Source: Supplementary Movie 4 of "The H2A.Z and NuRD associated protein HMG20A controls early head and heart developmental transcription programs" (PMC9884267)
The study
The authors ask what HMG20A does in chromatin and in early development, using human cells, Xenopus embryos and mouse embryonic stem cells (mESCs). In mESCs they depleted Hmg20a ("DP" clones) by using CRISPR/Cas9 to insert a triple transcription terminator behind the first ATG, then differentiated the cells.

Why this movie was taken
It is one of four live-imaging movies, one of wild type and three of independent DP clones, at Day 7.5 of a cardiomyocyte differentiation protocol. By listing order this is DP clone #48; no label in the frames confirms it. Embryoid bodies are formed in hanging drops and each is moved to a gelatin-coated well on Day 6; the protocol is designed to produce beating cardiomyocytes from about Day 7. Single panel, greyscale transmitted light, no fluorescent marker, 20x magnification. No clock or scale bar is shown; the frame interval is not stated, and many frames are duplicates.

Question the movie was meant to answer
Is there any contractile movement in the culture at this stage, and if so, where and with what rhythm?

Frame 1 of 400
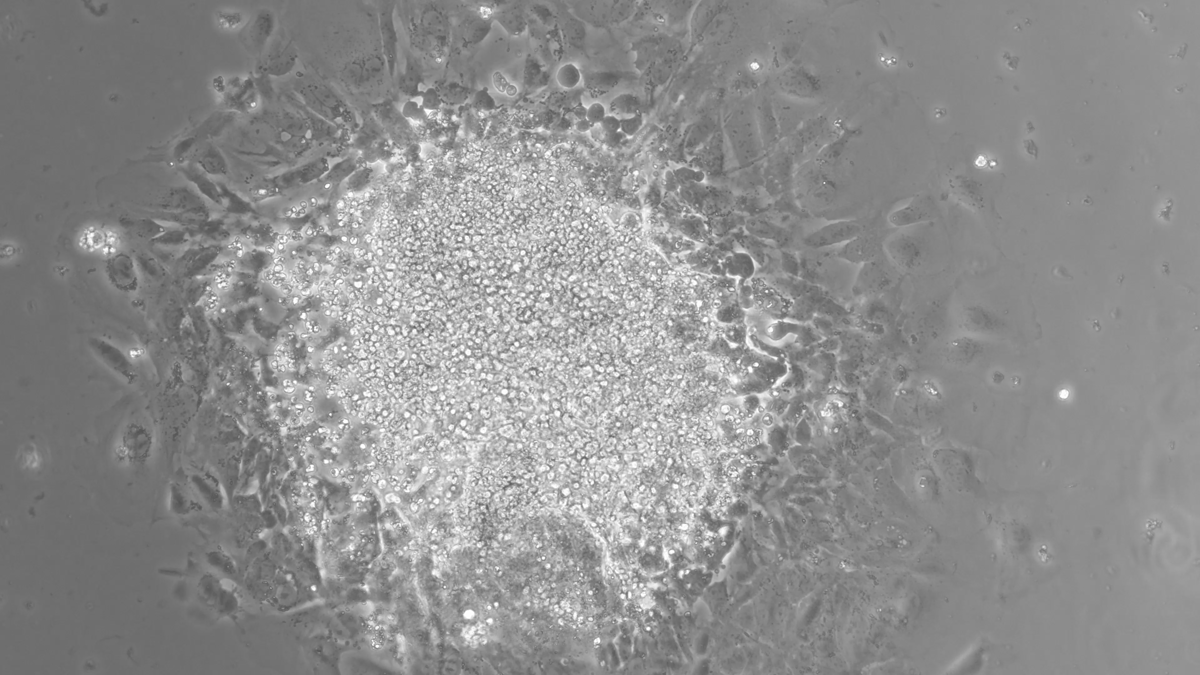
This embryoid body, made from mESCs probably depleted of Hmg20a (DP clone #48 by listing order), has attached to the gelatin about a day and a half after plating and is spreading outward. Its centre remains a thick mound of small, tightly packed, refractile cells. Flat and spindle-shaped cells have crawled out around it, thinning to a few very spread, isolated cells on the open substrate. They look fibroblast- or endoderm-like, but shape alone cannot assign lineage. The scattered bright, rounded bodies are probably dead or detached cells, common around embryoid bodies.

In such cultures, some mesodermal cells normally become cardiomyocytes. Pacemaker-like cells depolarise spontaneously, calcium enters and triggers further release from internal stores, and sarcomeres shorten. Gap junctions spread the excitation, so a patch twitches together and tugs its neighbours. HMG20A is a chromatin-binding protein, so the experiment asks whether cells lacking it can still switch on the genes that build this machinery.

For now, the frame shows successful attachment and outgrowth, so any lack of beating could not be blamed simply on failure to adhere. A still image cannot reveal contraction. The sign to look for is fast, repeated, reversible displacement of a cell group, distinct from slow crawling, drifting debris or whole-field shift.

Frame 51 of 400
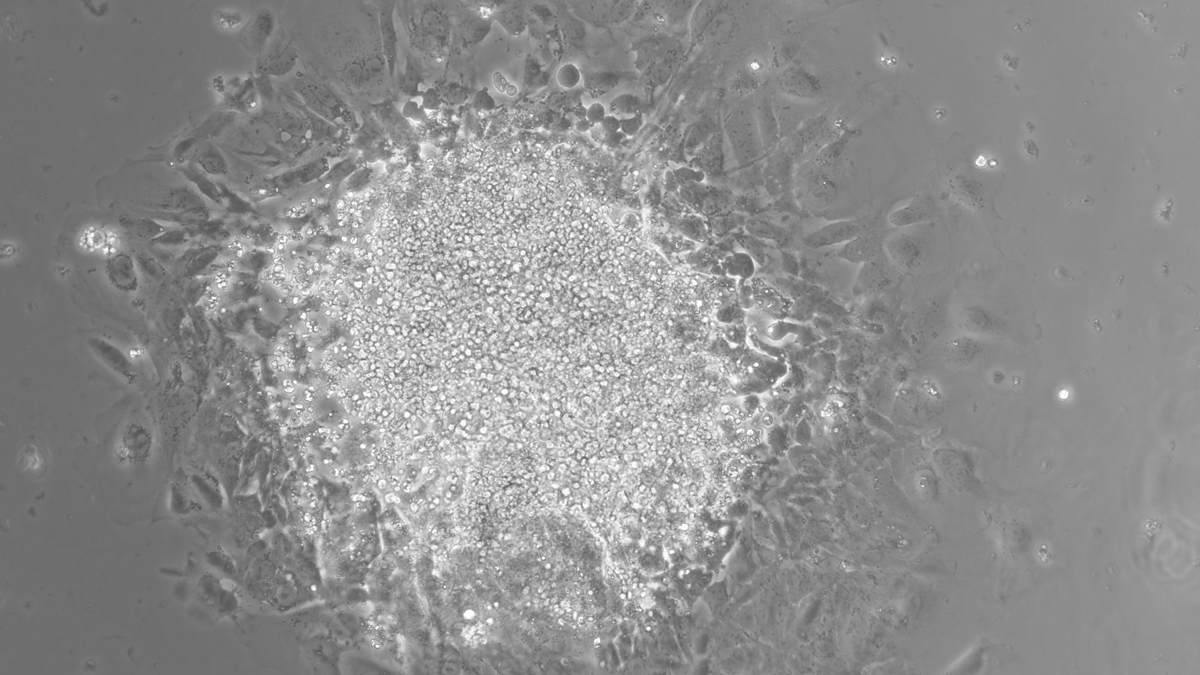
The embryoid body stays mechanically quiet over this stretch. The packed cells of the mound, the rim where they meet the outgrowth, and the spread cells beyond keep the same positions and outlines, with no patch shortening and relaxing or tugging its neighbours. What does change is slow and one-way: loose, out-of-focus bodies over the cell-free substrate creep along, probably floating in the medium, and a striped band crossing the rim gradually loses contrast. The band could be a cell process or strand sliding out of focus, or floating material above it. A twitch would recoil, and neither of these does.

A working cardiomyocyte patch would pull on the cells attached to it, so the stillness of both mound and rim argues against strong, coordinated beating here so far. It does not say which step is missing: the cells may not have become cardiomyocytes, may lack mature sarcomeres or calcium handling, or may simply be between beats. Because each image is repeated about seven times, this stretch holds only six or seven separate moments, so a very small or infrequent twitch could still be missed. The lack of visible crawling suggests only that little time has passed for migration.

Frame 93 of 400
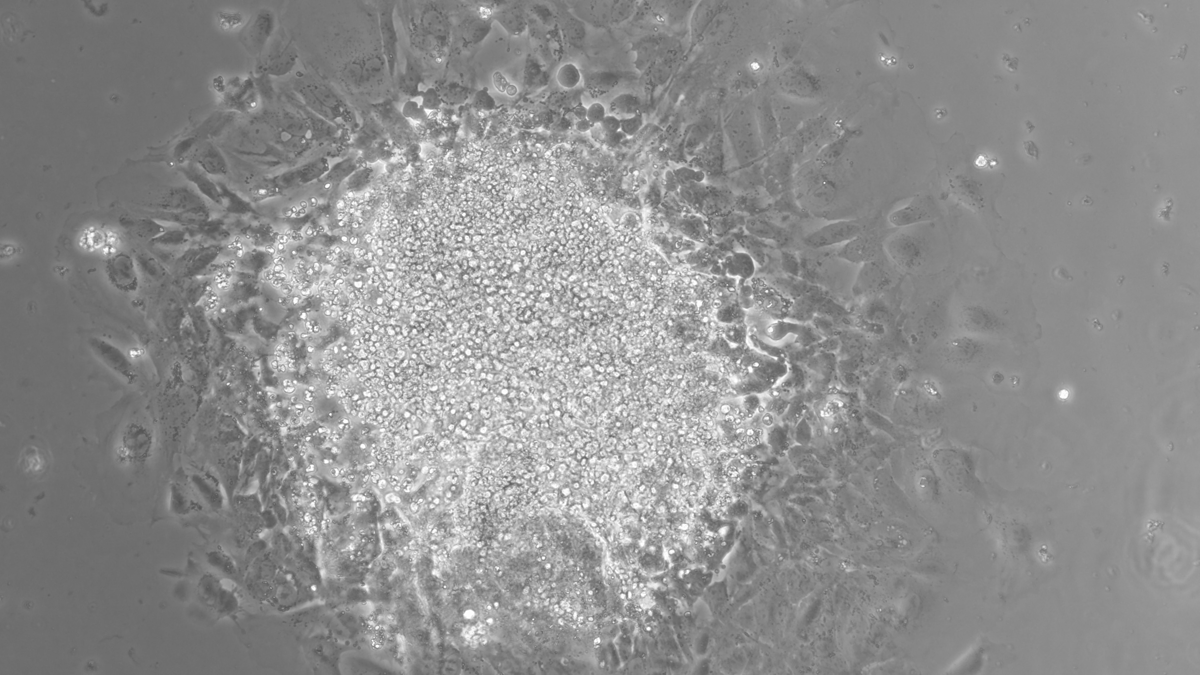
The embryoid body remains mechanically silent: neither the packed mound, the rim of rounded and elongated cells, nor the flat outgrowth shows a patch that shortens and relaxes. Even the spread cells at the outer edge keep their outlines, so nothing is visibly tugging on them through cell contacts. Loose bodies and out-of-focus material beyond the outgrowth keep creeping, carried by the medium and not by the cells, and the striped band across the rim goes on fading without recoil.

This stretch contains about eight separate moments. In the wild-type movie of the same set (first by listing order), two embryoid bodies each beat about once every six or seven moments. Patches of their mounds jump by roughly half a cell diameter and return, and each beat spans one or two moments. If this movie was taken at the same pace, a beat of that kind should have appeared here, so a simple pause between regular beats is now unlikely. The stillness fits a culture without an active, coupled cardiomyocyte patch in view. Whether Hmg20a loss blocked cardiac commitment or only delayed it cannot be read from movement alone; that needs cardiac gene expression.

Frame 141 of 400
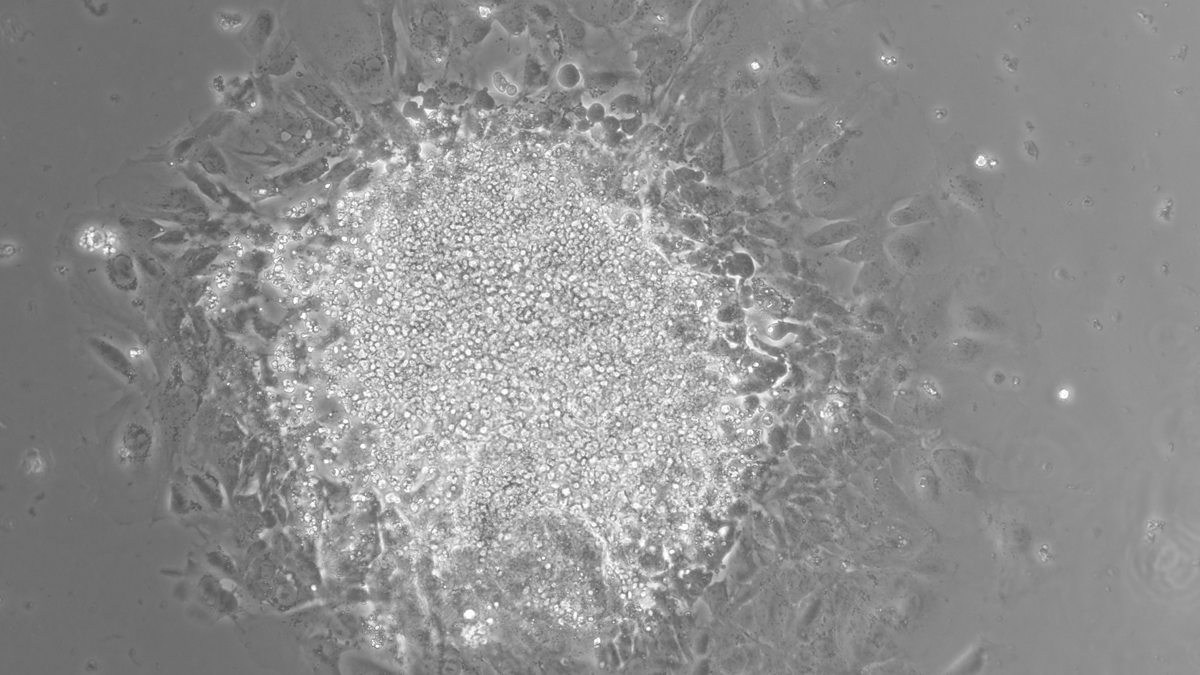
The embryoid body still shows no contraction: the mound, the rim of rounded cells and the flat outgrowth all keep their positions and outlines, with no shortening and recoil. The part of the field that changes most is the sparse edge of the outgrowth and the open substrate beyond it. Even there the spread cells hold their shape, and only faint out-of-focus material in the medium changes slightly.

A third quiet stretch adds weight against a regularly beating, coupled patch, but frame timing still limits how far that goes. In other embryoid body cultures, beating areas often lie in or beside the thick central mass. A strong contraction deep in this mound would probably jostle the packed cells at its surface, so their stillness argues against a large hidden focus. A few weakly contracting cells could still go unseen, as could cardiac precursors that have not yet assembled working sarcomeres.

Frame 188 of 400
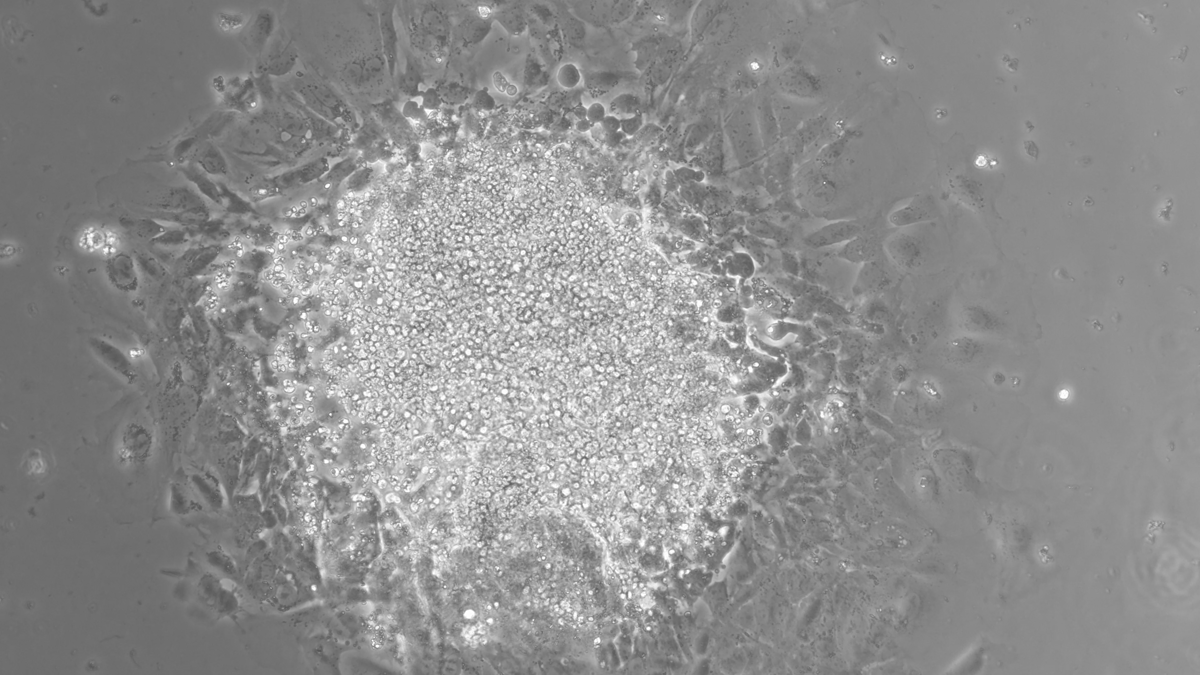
The embryoid body again produces no visible contraction. The mound, its rim and the spread outgrowth hold their positions at every moment compared. The changes are slow and one-way: out-of-focus material and a loose body beyond the outgrowth creep on, and a small patch at the mound's edge, beside the fading striped band, shifts in contrast without any cell boundary moving.

The stillness does not mean these cells exert no force. Spread cells of this kind normally pull steadily on the substrate through non-muscle actomyosin, but that tension changes over minutes, whereas a cardiomyocyte's calcium-triggered twitch lasts a fraction of a second and reverses. The elongated cells at the rim keep a constant shape, which fits steady tension without a twitching neighbour, though tension itself cannot be seen here.

Nearly half the recording has now passed without a beat, so a regularly active patch in view looks increasingly unlikely. A rare or very weak twitch remains possible, and the quiet still does not separate failed cardiac commitment from late maturation.

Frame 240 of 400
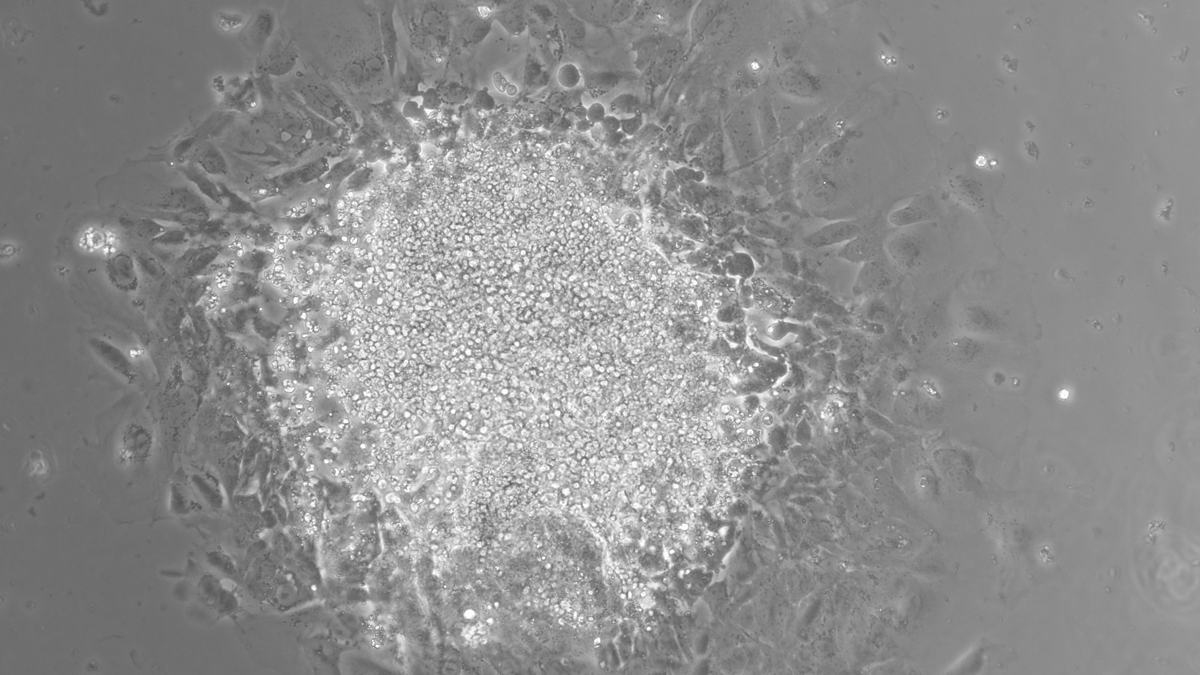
The embryoid body remains without visible contraction past the midpoint of the recording. The packed mound, including the curved fold near its lower edge, the rounded cells at the rim and the spread outgrowth keep their outlines and spacing. Loose and out-of-focus material beyond the outgrowth keeps creeping, and the patch at the mound's edge still changes slowly in contrast, but nothing shortens and recoils.

The spread cells stay flat and attached, so the quiet does not look like general collapse or detachment of the culture. A more specific problem with the cardiac programme is possible. In other work, HMG20A is found with the LSD1–CoREST complex, which removes activating histone marks (PMC8763317). In neural and islet beta cells it is thought to compete with its relative HMG20B and so relieve the complex's repression (PMC8171100). Without HMG20A, cells might therefore keep cardiac genes silenced, or activate them late. That is a guess: this movie shows only the missing movement, and even wild-type embryoid bodies vary in when they begin to beat.

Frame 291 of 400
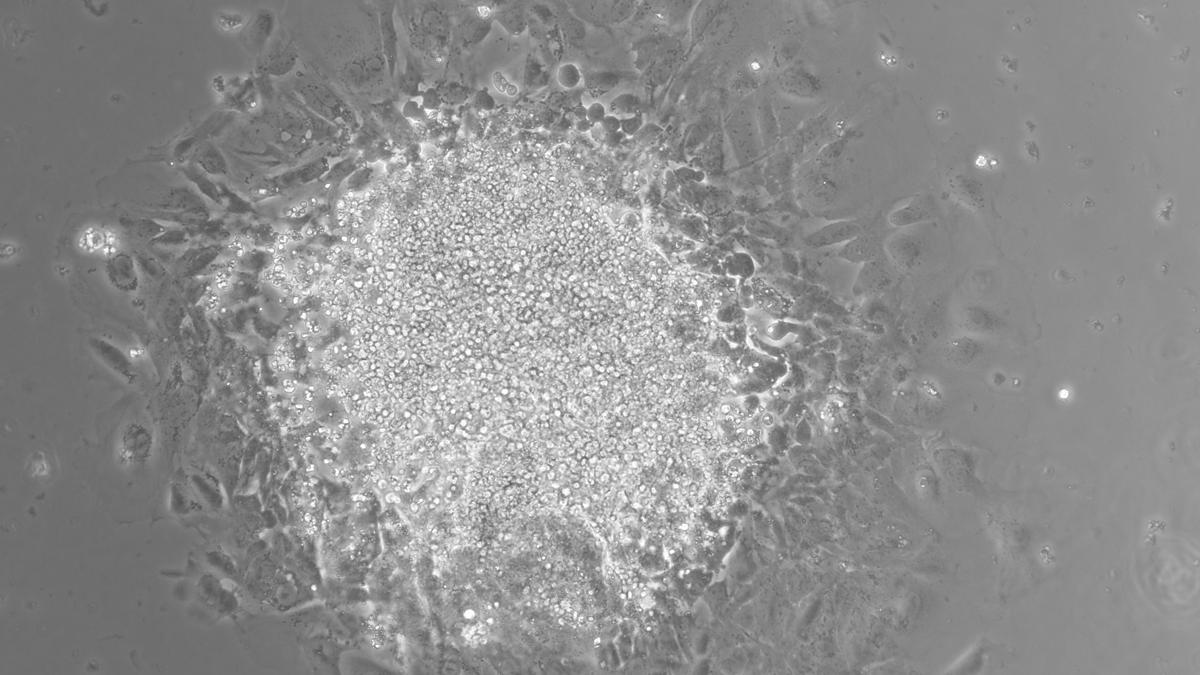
The embryoid body stays without visible contraction through this stretch too. The packed mound, its rim and the outgrowth keep their outlines and spacing, and the thin, spread cells at the outgrowth edge also hold still. One cell does change: a large, smooth, rounded cell lying just outside the rim begins to lose its circular outline, flattening on one side with a faint corner. This is local and does not reverse, so it is not a twitch; it is probably the cell's own cortex yielding or tightening.

Mechanical silence need not mean electrical silence. In the early mouse heart, asynchronous calcium transients appear in single cardiac precursors before any beating, and only later become coupled waves that drive contraction (PMC5059139). Cells at that earlier stage would look just like this in transmitted light, so a calcium indicator would be needed to tell them from cells that never entered the cardiac lineage. The movie therefore supports a missing or undetected mechanical output in this probable Hmg20a-depleted clone, but does not show how far along the cardiac path its cells have come.

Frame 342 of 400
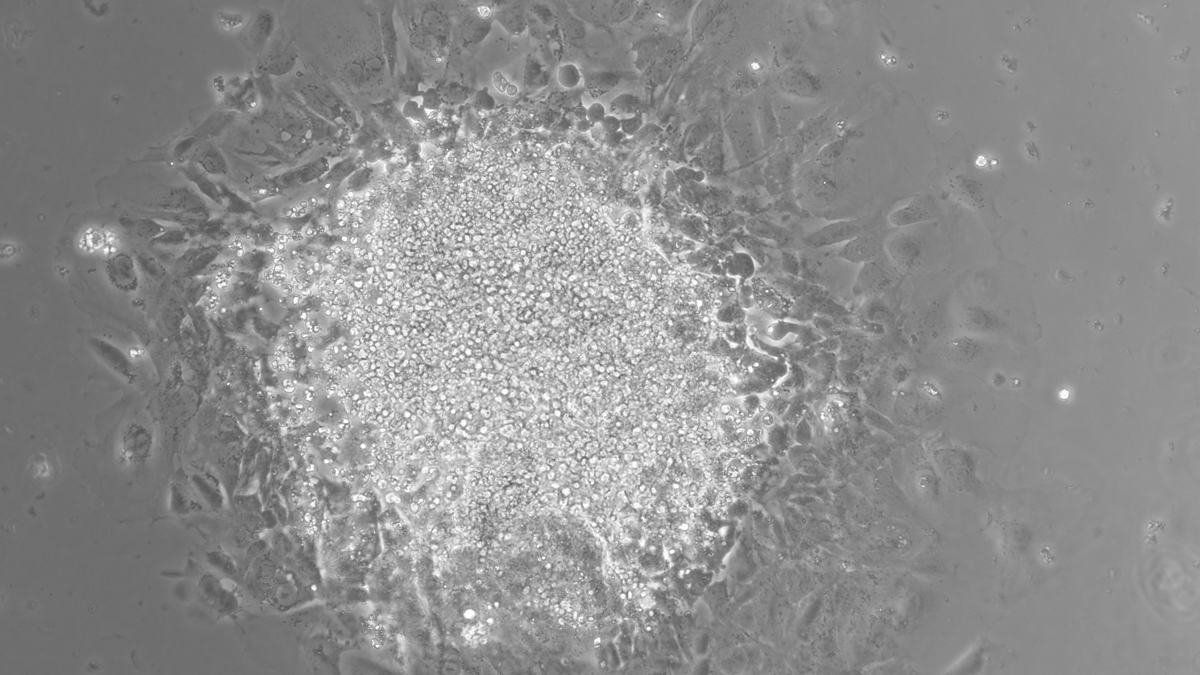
The rounded cell just outside the rim now pushes out a small bump at the corner where its outline had flattened, probably a membrane bleb. Blebs swell when pressure from the contractile actomyosin cortex drives cytoplasm through a weak spot, and they occur in dying, dividing and migrating cells (PMC3989058). The bump grows gradually and does not recoil, so it is not a beat, and no neighbour moves with it. Elsewhere the embryoid body shows no contraction: the packed mound, the rest of the rim and the spread outgrowth keep their outlines and spacing.

The sparse cells at the outgrowth edge are a useful test of single-cell behaviour. A cardiomyocyte with working sarcomeres can twitch without neighbours, so weak coupling alone would leave unsynchronised twitches rather than complete stillness. None of these thin cells visibly shortens, which fits a non-cardiac identity, though their shape cannot prove it.

The lower part of the culture runs out of view, so a small beating focus there could be missed unless it tugged on the visible mound. One embryoid body also cannot establish an effect of Hmg20a loss. That rests on comparison with wild type and the other clones.

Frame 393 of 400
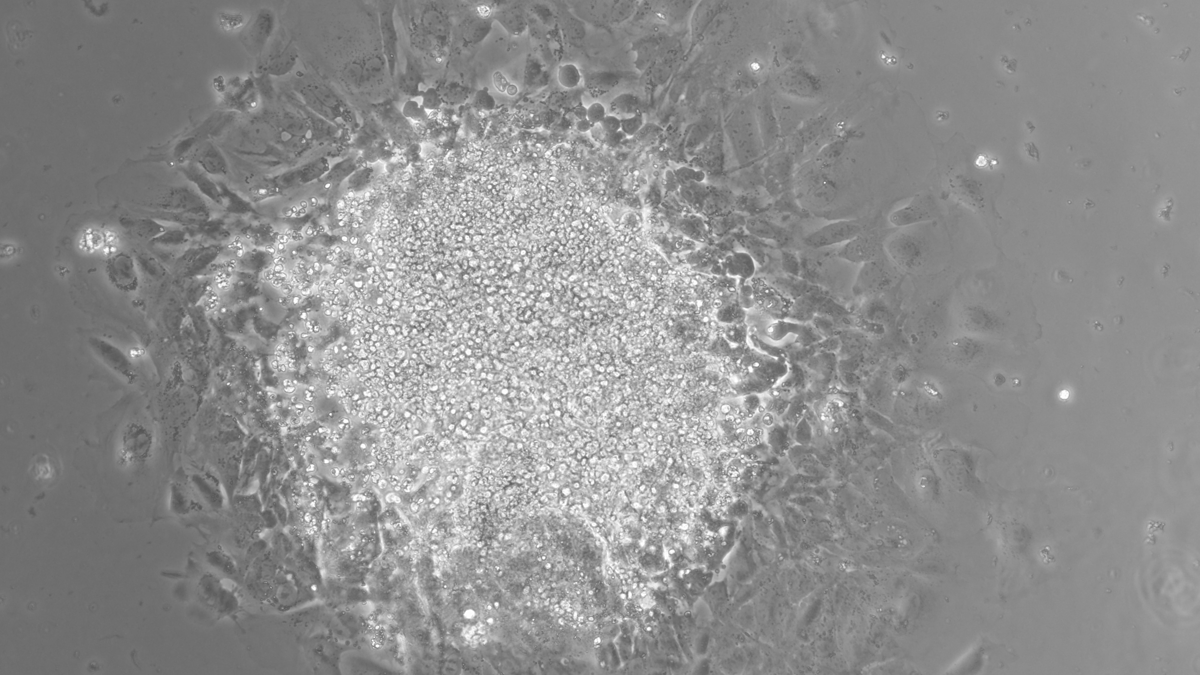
The embryoid body reaches the end of the recording without a visible contraction. The packed mound, the rim and the spread cells at the outgrowth edge keep their outlines and spacing. The one exception is the rounded cell outside the rim, whose bump sharpens into a distinct knob and persists, as a probable bleb would. For this probable Hmg20a-depleted clone, the movie therefore reveals neither a beating focus nor a rhythm, within the limits of unknown timing and the cropped lower edge.

The mound still consists of small, tightly packed cells, so one possibility is that many remain immature. Shape is weak evidence for this, because the beating wild-type mounds in this set are also made of small, packed cells. In other work, mESCs lacking LSD1, an enzyme of the complex HMG20A associates with, form abnormal embryoid bodies that keep more stem-cell-like cells (PMC10444793). Losing Hmg20a need not do the same, since HMG20A can also counteract that complex (PMC8171100). Staining for pluripotency and cardiac proteins, and following the culture for longer, would separate persistent immaturity from a block later in cardiac development or a simple delay.

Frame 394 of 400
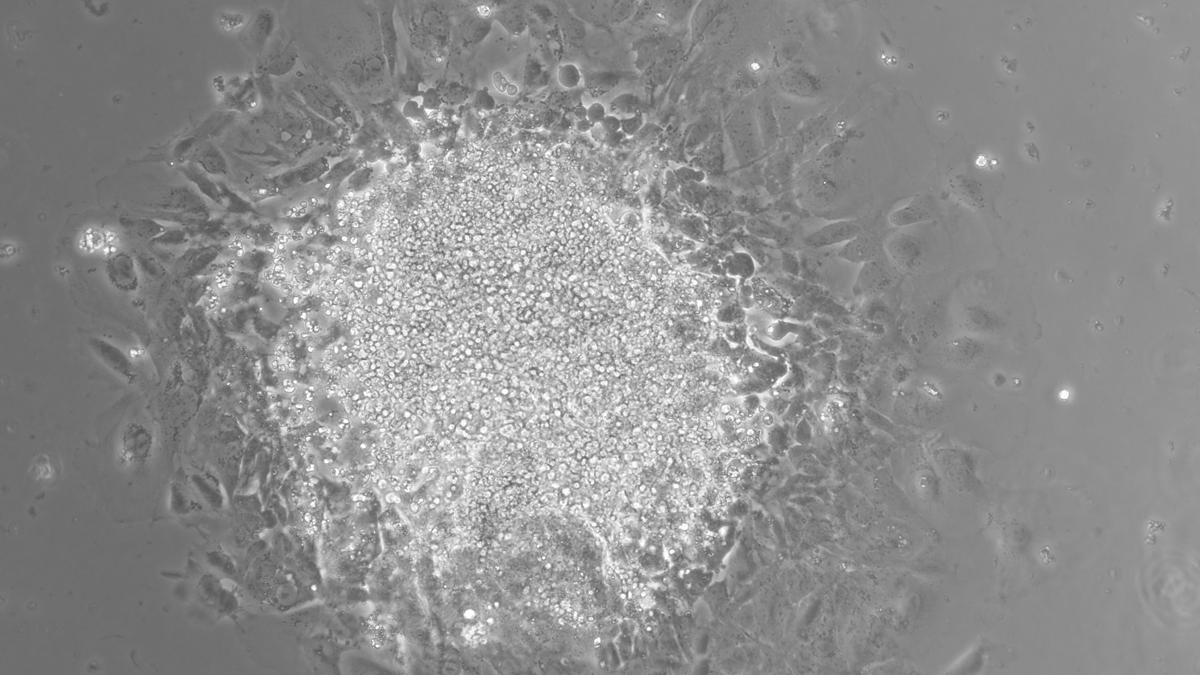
The embryoid body does not visibly change over this single-frame step: the packed mound, the rounded rim cells and the thin, spread cells at the outgrowth edge all keep their outlines and spacing, and the probable bleb on the rounded cell outside the rim remains. A twitching cardiomyocyte would displace its own edges or pull on attached neighbours, and neither is seen.

This step is not a copy of the same moment, because loose material beyond the outgrowth creeps on slightly, but it adds only one more quiet moment. So short a step could fall within the relaxed phase between beats. The conclusion still rests on the longer run of quiet comparisons: this probable Hmg20a-depleted culture is attached and spread but shows no detected contraction. Whether its cells lack cardiac identity, working sarcomeres or calcium-triggered activation remains open.

